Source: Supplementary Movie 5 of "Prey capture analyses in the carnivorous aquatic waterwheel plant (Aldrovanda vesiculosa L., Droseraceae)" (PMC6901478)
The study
The authors put live water fleas (Daphnia longicephala) into small water-filled cuvettes, each with one cut-off, open underwater snap-trap of an Australian ecotype of Aldrovanda vesiculosa, and film the encounters at high speed. A trap has two convex lobes joined by a midrib, with infolded, toothed rims and touch-sensitive trigger hairs inside; foliar bristles stand next to it. The flea swims with its long second antennae and has a tail spine.

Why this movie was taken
It is one of 14 recorded prey encounters (number 5), with an unmodified trap and a 6-day-old flea at about 8 animals per ml. Single greyscale view through a horizontal stereomicroscope, no stain or label; the trap's stalk is fixed in modelling clay. Recorded at 1,000 frames per second, played at 20 per second; if no frames were skipped, frames are 1 ms apart, but this is not confirmed for this file. Scale bar 1 mm; no clock.

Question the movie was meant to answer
How do the flea and the trap move and affect each other during an encounter, and what becomes of the flea?

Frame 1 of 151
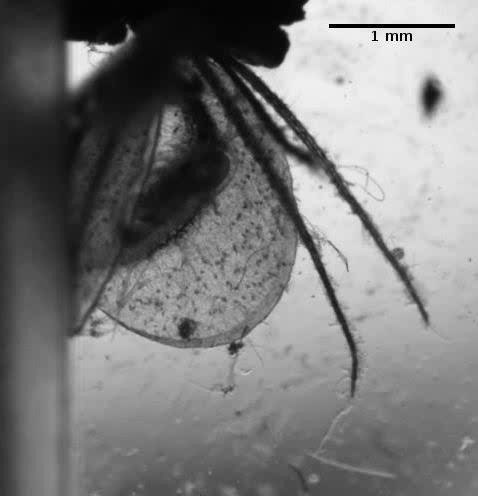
The system pairs a snap-trap that converts touch into movement with an animal small enough to fit inside it. The *Aldrovanda* trap's two thin lobes are joined by a midrib. In earlier work, deflecting the inner trigger hairs elicits action potentials; motor-zone cells beside the midrib then lose turgor, and the midrib, probably also releasing stored elastic stress, bends and swings the lobes shut within tens to about a hundred milliseconds. Slower narrowing and digestion follow. The encounter tests whether the flea, rowing with its second antennae, touches the hairs and whether it can leave before the rims meet; at 1 ms per frame, 151 frames would span about 0.15 s.

The trap appears open and not yet closing: its lobes diverge, with one rounded, translucent lobe seen largely face-on and the free edge of the other standing apart from it. The dark dots on the lobe are probably glands, and the long, spiny foliar bristles extend beyond the trap from its base. A dense, elongated body with a rounded end and a faint pale margin lies between the lobes, probably the flea already inside, though the thicker tissue around the midrib could contribute to this darkness. Neither trigger hairs nor antennae can be identified with confidence, so one frame cannot show whether stimulation has begun.

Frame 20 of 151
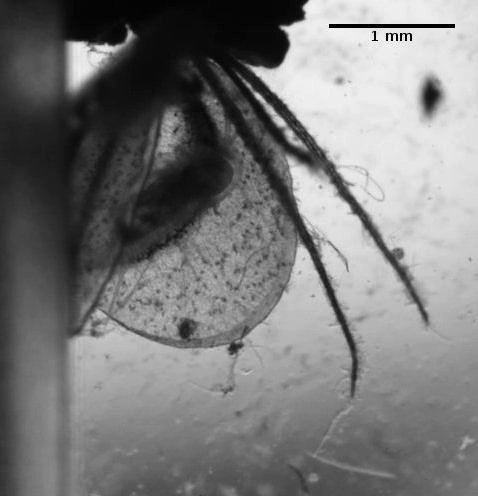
The flea now seems to be moving on its own inside a trap that has not yet responded. The dark body holds almost still until about frame 14. By frame 20 its rounded end has shifted by less than a tenth of a millimetre, away from the trap base and toward the exposed face of the lobe. At the opposite end, a thin straight strand that at first sticks out past the exposed lobe's rim swings about a tenth of a millimetre toward the other lobe. It turns in the same sense as the body, so it is probably the flea's tail spine, though an antenna is possible. The lobe rims and bristles stay where they were, so midrib bending, which would swing the rims together, is not evident.

Much of the dark mass is therefore prey, although the speckled lower border that stays put is probably gland-rich trap tissue. The turn could come from an antennal stroke or a push with the limbs. A spine sweeping through the trap mouth could bend a trigger hair, but no hair can be resolved, so neither a touch nor an action potential on its way to the motor cells can be seen.

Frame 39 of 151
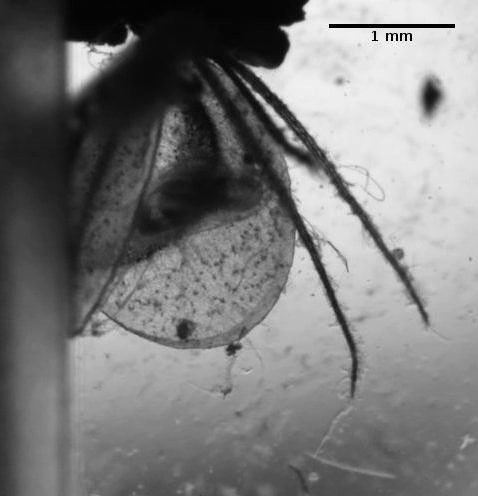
The flea is actively turning and driving itself across the trap, and while it does so both lobes begin a very small inward movement. The flea's rounded end travels about 0.2 mm toward the exposed lobe's free edge, fastest between about frames 26 and 33 and then slowing, as its body swings toward lying across the trap. That surge and slowdown suit a single antennal stroke braked by water drag, though the antennae cannot be resolved here. A compact dark spot comes clear of the shadowed tissue and travels with this end, so it is probably the compound eye, marking the head. Much of the lower border turns with the body, so it includes carapace.

From about frame 30 the exposed lobe's edge and the other lobe's rim drift toward each other, each by only about 0.02 mm by frame 39. A flea pushing against a lobe would not draw both inward, so this is probably the first midrib bending, although water stirred by the sweep could pull on the thin lobes. If it is bending, the stimulus came before the sweep ended: from the flea's first turning some 15 ms earlier or from a touch before the recording. No contact with a hair is visible.

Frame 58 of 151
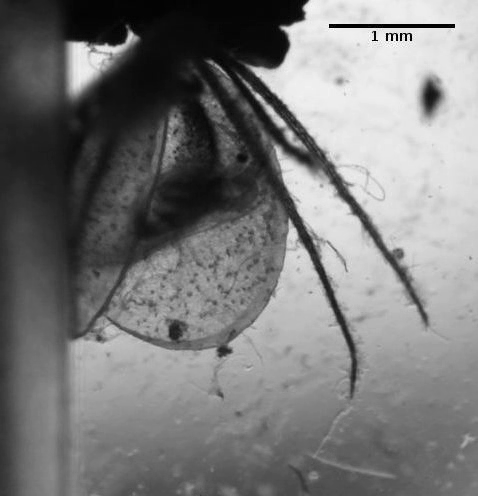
The trap has started to close: both lobes now swing toward each other together, gathering pace from about frame 45. Each has moved inward by about 0.07 mm since frame 39 and is now travelling at 7 to 8 mm per second. Debris stuck to the exposed lobe moves with it while the foliar bristles stay still, so the trap itself is moving. Matched inward movement on both sides is what a bending midrib shared by the two lobes would give; a flea pushing outward would spread them. Motor-zone cells beside the midrib are probably now losing turgor after an action potential, but contact with a trigger hair was never seen.

The flea is no longer driving its head toward the exposed lobe's edge; its probable eye reverses at about frame 43 and then drifts inward about as far as that lobe does, so the lobe or displaced water may be carrying it. Fine parallel lines cross from beside the other lobe between about frames 44 and 52, and a strand lies across the clear window above the eye by frames 52 to 58. This is probably a bristle-bearing second antenna swinging forward through the trap, and it could touch trigger hairs, although the lobes were already creeping inward before it appeared. The rims remain well apart.

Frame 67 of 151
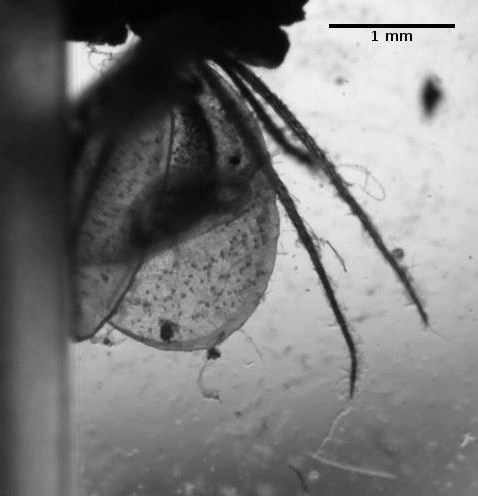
The trap is at the fastest part of its closure, with both lobes rotating toward each other. In these nine frames the exposed lobe's free edge moves about 0.07 mm inward, roughly what it covered over the previous nineteen, and the other lobe's rim advances about 0.1 mm. Their speeds peak near 8 and 12 mm per second at about frames 63 to 66. The rise is progressive, without a sudden buckling jump, which suits lobes levered by a bending midrib against water drag. Turgor loss in the motor cells, together with released elastic stress, is probably driving the bend.

The flea shifts toward the other lobe. Its probable eye moves about 0.07 mm in the direction the exposed lobe is moving, with little turning of the body, so the lobe or displaced water is probably carrying it, although weak swimming cannot be excluded. The flea is not passive: from about frame 62 a jointed-looking strand projects past the exposed lobe's edge at the level of the head and begins to swing away from the trap base. It is probably a second antenna reaching out through the mouth, which shows the trap is not sealed there. The other lobe's rim now sweeps across the flea's rear, so more of its body lies within the closing trap.

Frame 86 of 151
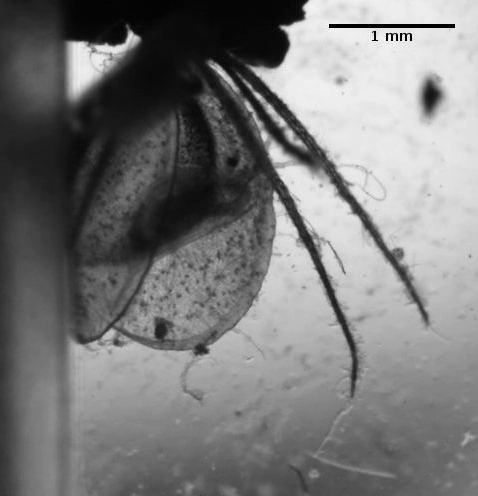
The trap brakes sharply and then keeps closing more slowly. The exposed lobe drops from about 8 to 1 mm per second between frames 67 and 73, and the other lobe from about 12 to 4. After that the exposed lobe only creeps, while the other lobe's rim still edges over the flea and slows to about 2 mm per second by frame 86, having advanced about 0.09 mm in all.

The flea's body stops being carried at about frame 69, just as the lobes brake; its probable eye then shifts only about 0.01 mm. Stopping together fits a carapace that has met the lobes, but rims touching out of view, resistance of squeezed water or the end of the midrib's fast bend could also explain it. No deformation of lobe or carapace is visible.

The flea is nevertheless beating. The strand beyond the exposed lobe's edge lengthens and swings away from the trap base until it points straight out toward the foliar bristles. This is probably a second antenna making a full sweep with no matching body displacement, as expected of an animal held or hemmed in.

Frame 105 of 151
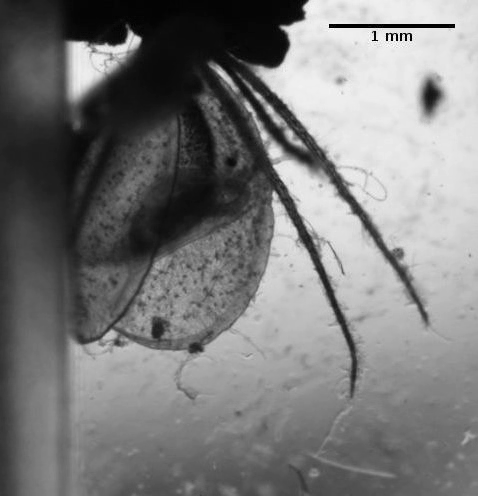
The trap has almost stalled, with only a slow creep of the exposed lobe left from the earlier swing. Debris near that lobe's tip moves another 0.04 mm or so inward, under half its advance in the previous interval, while the side edge shifts only about 0.02 mm. The other lobe's rim advances just 0.01 mm or so across the flea. The midrib is probably near the end of this bending burst, though the flea or trapped water could be resisting further closure. A wedged flea remains a guess, since no carapace deformation or firm contact can be made out.

The flea's body stays lying across the trap, its probable eye drifting only about as much as the lobe's side edge, but its antenna keeps working. The strand outside the exposed lobe's edge holds fully extended until about frame 98 and then starts to swing back toward the trap base, probably the turn from power to recovery stroke. The stroke leaves the body where it is. The antenna also shows that a gap remains beside the head, whereas the rims' overlap near the tips shows no seal, because one lobe lies in front of the other in this view.

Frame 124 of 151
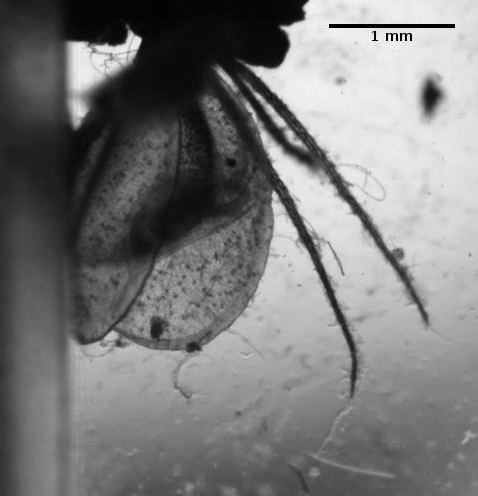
The trap holds its partly closed posture while the flea's antenna swings back inside. Debris on the exposed lobe and the other lobe's rim each creep inward only about 0.01 to 0.02 mm, so the fast bending burst seems nearly spent.

The strand projecting past the exposed lobe's edge tilts back toward the trap base and is drawn out of sight by about frame 118. Over the same period, at about frames 110 to 120, a thin dark strand crosses the clear window beside the flea's probable eye, moving away from the exposed lobe's edge. Together these are probably a second antenna, or the pair, making a recovery stroke. The eye and carapace hardly move, so the stroke is not propelling the body, perhaps because the narrowed space limits it. Whether it touches trigger hairs is not visible.

A blurred dark outline at the trap base slides by about a tenth of a millimetre. The lobes and bristles do not move with it, so it is probably a separate, out-of-focus body, such as another flea in this crowded cuvette, and not trap tissue.

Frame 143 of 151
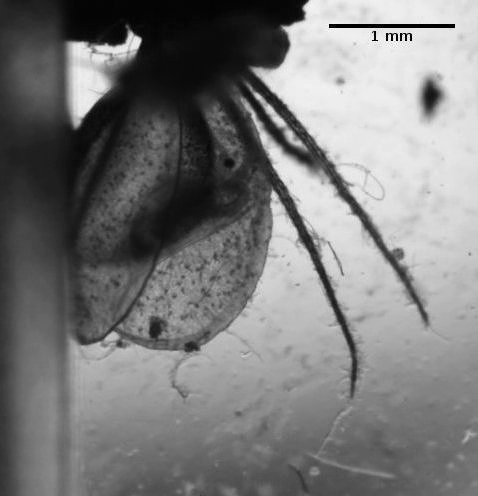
The trap is practically at rest, so the fast midrib bending is essentially spent while the rims still appear parted. Debris on the exposed lobe and the other lobe's rim creep inward only about 0.01 mm. The slow narrowing known from other work would be too gradual to show here.

The flea has not left and is probably starting another stroke. Its probable eye drifts only about 0.02 mm, but fine striations lie between the eye and the exposed lobe's edge at about frames 124 to 137, and diagonal streaks then spread across the clear window by frames 140 to 143. These are probably the bristles of a second antenna folding and then swinging forward again, as they did during closure, still without moving the body.

The blurred dark mass at the trap base slides some 0.2 mm across it: its trailing edge uncovers background while its leading edge covers the bristle bases. The lobes and bristles do not follow, so a second, out-of-focus flea passing close by is likely, although no diagnostic anatomy is resolved.

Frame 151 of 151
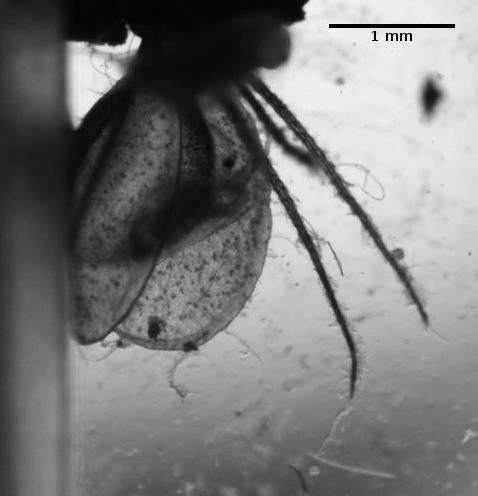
The trap ends the clip in its partly closed posture with the flea still between its lobes. Debris on the exposed lobe creeps inward by only about 0.01 mm and the other rim holds still, which fits a spent burst of midrib bending. Between a tenth and three-quarters of the swing took only from about frame 45 to 72, under 30 ms if no frames were skipped, and the rest was slow creep. That lies within the 20 to 100 ms reported for *Aldrovanda* closure [PMC9330566].

The flea's probable eye and carapace stay put, but diagonal streaks shift across the clear window beside the eye, and from about frame 149 a translucent strand emerges past the exposed lobe's edge near the head. A strand came out at the same place at about frame 62 after similar streaks, so this is probably a second antenna beginning its next stroke, about 90 ms after the last. The blurred body at the trap base keeps sliding toward the foliar bristles without moving the trap, supporting a second flea.

The flea is therefore confined but still beating its antennae. Sealing, escape and death all lie beyond this recording.

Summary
The trap converts touch into movement. In earlier work, bent trigger hairs elicit action potentials, motor-zone cells beside the midrib lose turgor, and the midrib, also releasing elastic stress, bends and swings the lobes together in 20–100 ms [PMC4846995, PMC9330566]. Times assume 1 ms per frame.

The flea was probably already between the open lobes at the start. From about 14 ms it turned and drove its head toward the exposed lobe's edge, fastest at 26–33 ms. Both lobes crept inward from about 30 ms and accelerated together from about 45 ms, peaking near 8 and 12 mm per second at 63–66 ms. They braked sharply at about 67–73 ms, and little but creep remained after about 90 ms. In all, the lobes' edges moved roughly 0.2–0.3 mm each. The flea was displaced with the exposed lobe until 69 ms, then lay nearly still across the trap. Meanwhile a probable second antenna swept through the trap (44–58 ms), reached out past the exposed lobe's edge (62–98 ms), swung back by about 118 ms and emerged again at 149 ms. A probable second flea passed the trap base.

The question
The movie answers this partly. The flea moved inside an open trap, and the lobes then closed around it. Its early turning plausibly triggered closure, but the lobes were already creeping inward during its fastest sweep, so an earlier touch cannot be excluded, and hair contact was never visible. The trap's effect on the flea is clearer: at frames 58–67 the flea shifted along with the exposed lobe, and when the lobes braked it stopped. Its antenna kept stroking, partly outside the trap, without moving the body. The flea was enclosed and had not escaped by frame 151. The authors list this encounter as a successful capture, but sealing, injury and death are not shown.

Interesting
First, both lobes began to creep inward about 15 ms after the flea's first turning and during its fastest sweep. This could be a very short hair-to-motor-cell delay, a response to an unseen earlier touch, or at first only water stirred by the flea. Confidence in the timing is moderate, in its cause low. Deflecting single hairs while recording action potentials and filming would measure the delay.

Second, the flea completed an antennal stroke cycle of about 90 ms without displacing its body, with the antenna reaching out of the partly closed trap. The trap may hold prey by pinning the body or by spoiling the stroke before the rims seal. Confidence in the stroke is fairly high, in the reason it failed low. Comparing stroke and displacement in open and closed traps, from two angles, would test this.

Third, both lobes braked within a few milliseconds of the flea's body stopping, with the rims apparently parted. The prey may act as a wedge, the rims may touch out of view, or the midrib may have finished its fast bend before slow narrowing. Confidence in the shared braking is high, in a prey effect low. Comparing empty traps with traps holding different-sized fleas, filmed from two angles for longer, would test this.

